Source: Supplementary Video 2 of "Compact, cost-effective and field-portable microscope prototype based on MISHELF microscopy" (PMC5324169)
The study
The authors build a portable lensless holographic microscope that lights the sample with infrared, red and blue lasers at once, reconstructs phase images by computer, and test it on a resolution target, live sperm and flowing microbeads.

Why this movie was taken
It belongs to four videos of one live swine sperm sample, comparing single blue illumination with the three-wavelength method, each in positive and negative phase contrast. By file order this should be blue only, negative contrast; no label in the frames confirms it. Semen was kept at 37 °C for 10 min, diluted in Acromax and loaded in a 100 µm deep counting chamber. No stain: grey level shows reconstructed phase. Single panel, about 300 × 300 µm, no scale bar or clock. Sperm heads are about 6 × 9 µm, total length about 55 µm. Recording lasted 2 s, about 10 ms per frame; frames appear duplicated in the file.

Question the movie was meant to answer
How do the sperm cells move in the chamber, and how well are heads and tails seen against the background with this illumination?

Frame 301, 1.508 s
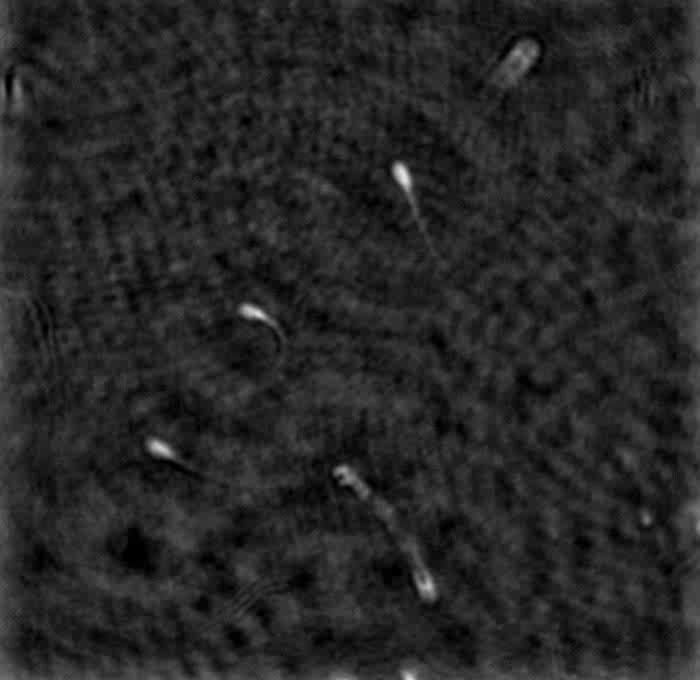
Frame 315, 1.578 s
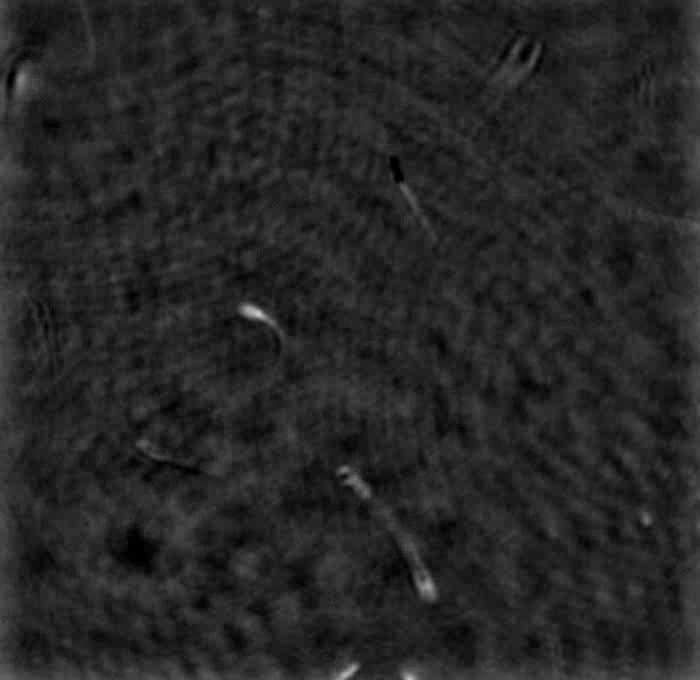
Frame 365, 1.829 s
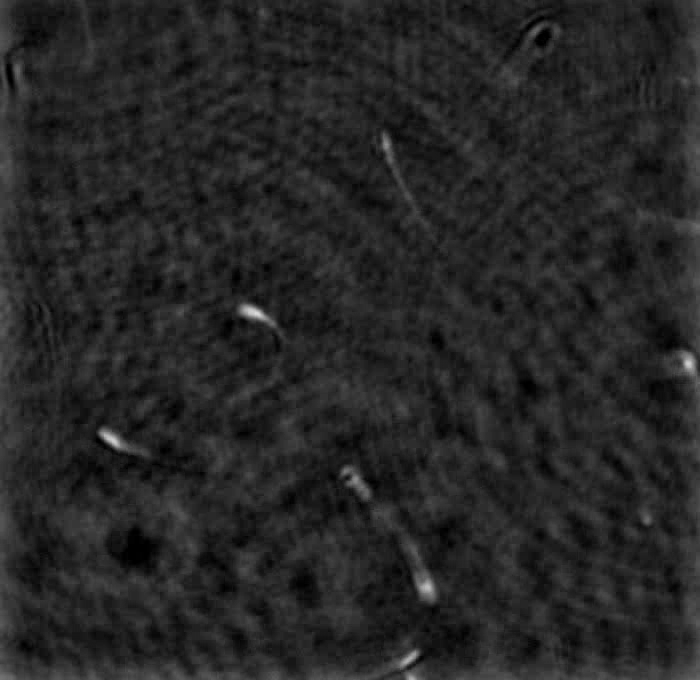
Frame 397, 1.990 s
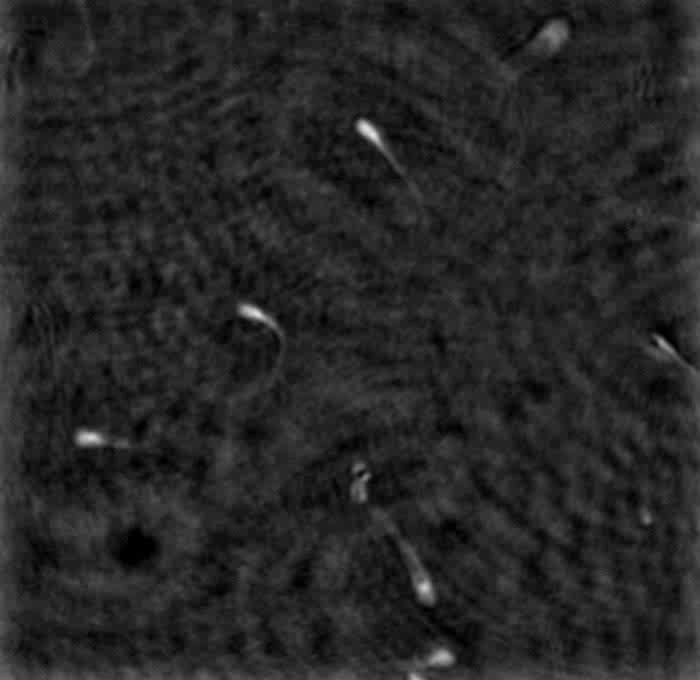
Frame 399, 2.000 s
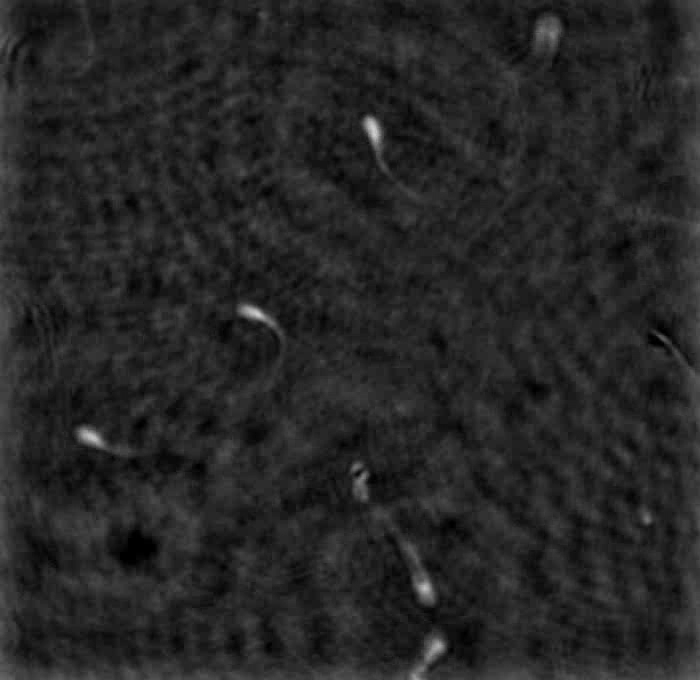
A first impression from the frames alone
A late entrant fades at nearly the same rate as the other swimmers but about half a cycle out of phase. Seen: the right-edge sperm is bright near 1.714, 1.824 and 1.940 s, and hollow, dark or thin near 1.769, 1.884 and 2.000 s, about every 115 ms. The lower-edge sperm does the reverse, thin or dim near 1.714, 1.827 and 1.940 s and bright near 1.769, 1.884 and 1.990 s. The right and lower swimmers dim near 1.81–1.83 and 1.935–1.965 s. Opposite phase in the same frames argues against a whole-image reconstruction flicker, the worry left open in the notes. Inference: several sperm roll at nearly the same rate (one turn in about 230–250 ms) despite different forward speeds (about 50 and 65 µm/s), so the earlier synchrony of the right and lower cells may be similar rates with a chance phase. The similar rate is itself worth explaining. Only two to three cycles are available for the late cells, and the frames shown here are about 55 ms apart.

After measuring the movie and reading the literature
Rolling sperm blink, one out of step
In one 2-second recording, five swimming pig sperm blink roughly seven to nine times a second, most likely because their flat heads turn edge-on as they roll, and one late arrival blinks out of step with its neighbours, so this is not a whole-picture flicker.

Swimming mammalian sperm roll, and their heads are flat. Here heads alternate between a broad bright paddle and a thin, hollow or dark outline. The question was whether a sperm arriving late at the right edge does so at its neighbours' rate but out of step.

First, the limits. The late cell offers two complete fades. The lower-edge cell, its supposed opposite, crosses the image border and is irregular. The test that identifies rolling, head tilt cycling at twice the fade period, passed in 2 of 5 swimmers and was not met in the other three, all with 40 frames or fewer.

What is seen: in 200 distinct frames the right-edge cell fades at 1.760 and 1.873 s, and again as the file ends, as the first reader noted. The right swimmer fades every 126 ms (16 events), the lower every 125 ms (11), the left every 147 ms (3). Both complete fades of the late cell fall 0.32-0.45 cycle after the right cell's.

Whole-image flicker is very unlikely. The stationary sperm varies 5-6% in area against 39-60% in five swimmers, and fade times agree between reconstructions. A small background component near 126 ms and one background block weakly correlated with the right cell (r 0.32) remain unexplained. The companion movies show the same recording, so there is no biological repeat.

For the right and lower cells, tilt cycles at 254 and 252 ms, about twice the fade period, as a rolling flat head would give. For the late cells rolling is inferred by likeness. Dark cores expected of phase wrapping appear in 7 of 7 right-edge fade frames but 8 of 17 right-cell ones, so wrapping is only part of the picture. Full versus alternating rolling was not measured.

The first reader suggested that right and lower merely share a rate by chance. Partly supported: their lag drifts by -2.0 +/- 0.6 ms per cycle, so they are not exactly locked. Yet 11 of 11 fades coincide within 20 ms and only 0.8% of circular shifts match that. At 116-179 um apart, coupling seems unlikely, but one pair cannot settle it.

The nearest opened paper, PMC6199306, used the same head signal to measure spin in bovine sperm. The source paper's text and Figures 5, 6 and 9 do not report it. What remains is a small, ordinary example.

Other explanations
1. Whole-image flicker, about 1%: against, 2 of 2 complete right-edge fades are out of step, the stationary sperm is steady and both reconstructions agree. For, a small background component near 126 ms and one block at r 0.32.
2. Stage or fluid vibration near 8 Hz, about 1%: against, stationary cell position has a 126-ms fraction of only 0.02-0.06 and fades are out of step between cells.
3. Depth bobbing or defocus alone, about 4% for right and lower, about 10% for the right-edge cell where the tilt test failed: Figure 6 and Video 5 do show depth zigzags; tilt and width changes in right and lower argue against it as sole cause.
4. Coupling or shared drive of right and lower, about 6%: for, 11 of 11 fades coincide within -20 to +10 ms, zero lag is matched by only 0.8% of circular shifts, interval jitter r 0.40 (10 intervals, weak). Against, lag drifts -2.0 +/- 0.6 ms per cycle, cells are 116-179 um apart, and this is one pair noticed among several.
5. Lower-edge cell only, border crossing contributes: about 60%.

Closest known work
NEAREST, opened: PMC6199306, lens-free holography of bovine sperm. It says phase wrapping occurs when the thicker side of the head aligns with the light and uses successive events to get head spin. Same: imaging kind, optical effect, rolling. Differs: bovine, 524 cells, two views. Left as new: only the fade rates and relative phases of a few swine cells in one recording.
PMC8387022 (opened): bovine rolling from head light-intensity pulses in phase contrast; intervals not constant.
PMC9790903 (opened): trapped human sperm, group means mostly about 5-9 Hz, earlier 4-8 Hz; here about 4 turns per second if rolling is full.
PMC10729817 (opened): human sperm; recounts blinking 'flashes of light' as a flat head rotates.
PMC9918952 (opened): review of this microscope; no head roll in passages read.
PMC6023239 and PMC4354980 (abstracts only): mouse sperm rolling, alternating or tied to beat.

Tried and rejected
Tilt-period test in left, right-edge and lower-edge cells: did not show the 2:1 ratio, too few frames. Signed minimum as wrap measure: clipped by the display; dark-core count gave mixed results. Lateral head displacement: right 256 ms but weak (0.23), lower 383 ms, no support. Static debris: too dim to serve as control. Defocused upper cell: blue data about 234 ms, three-wavelength 204 ms with SD 50, not counted. Surrogates: no preferred phase of late cells.

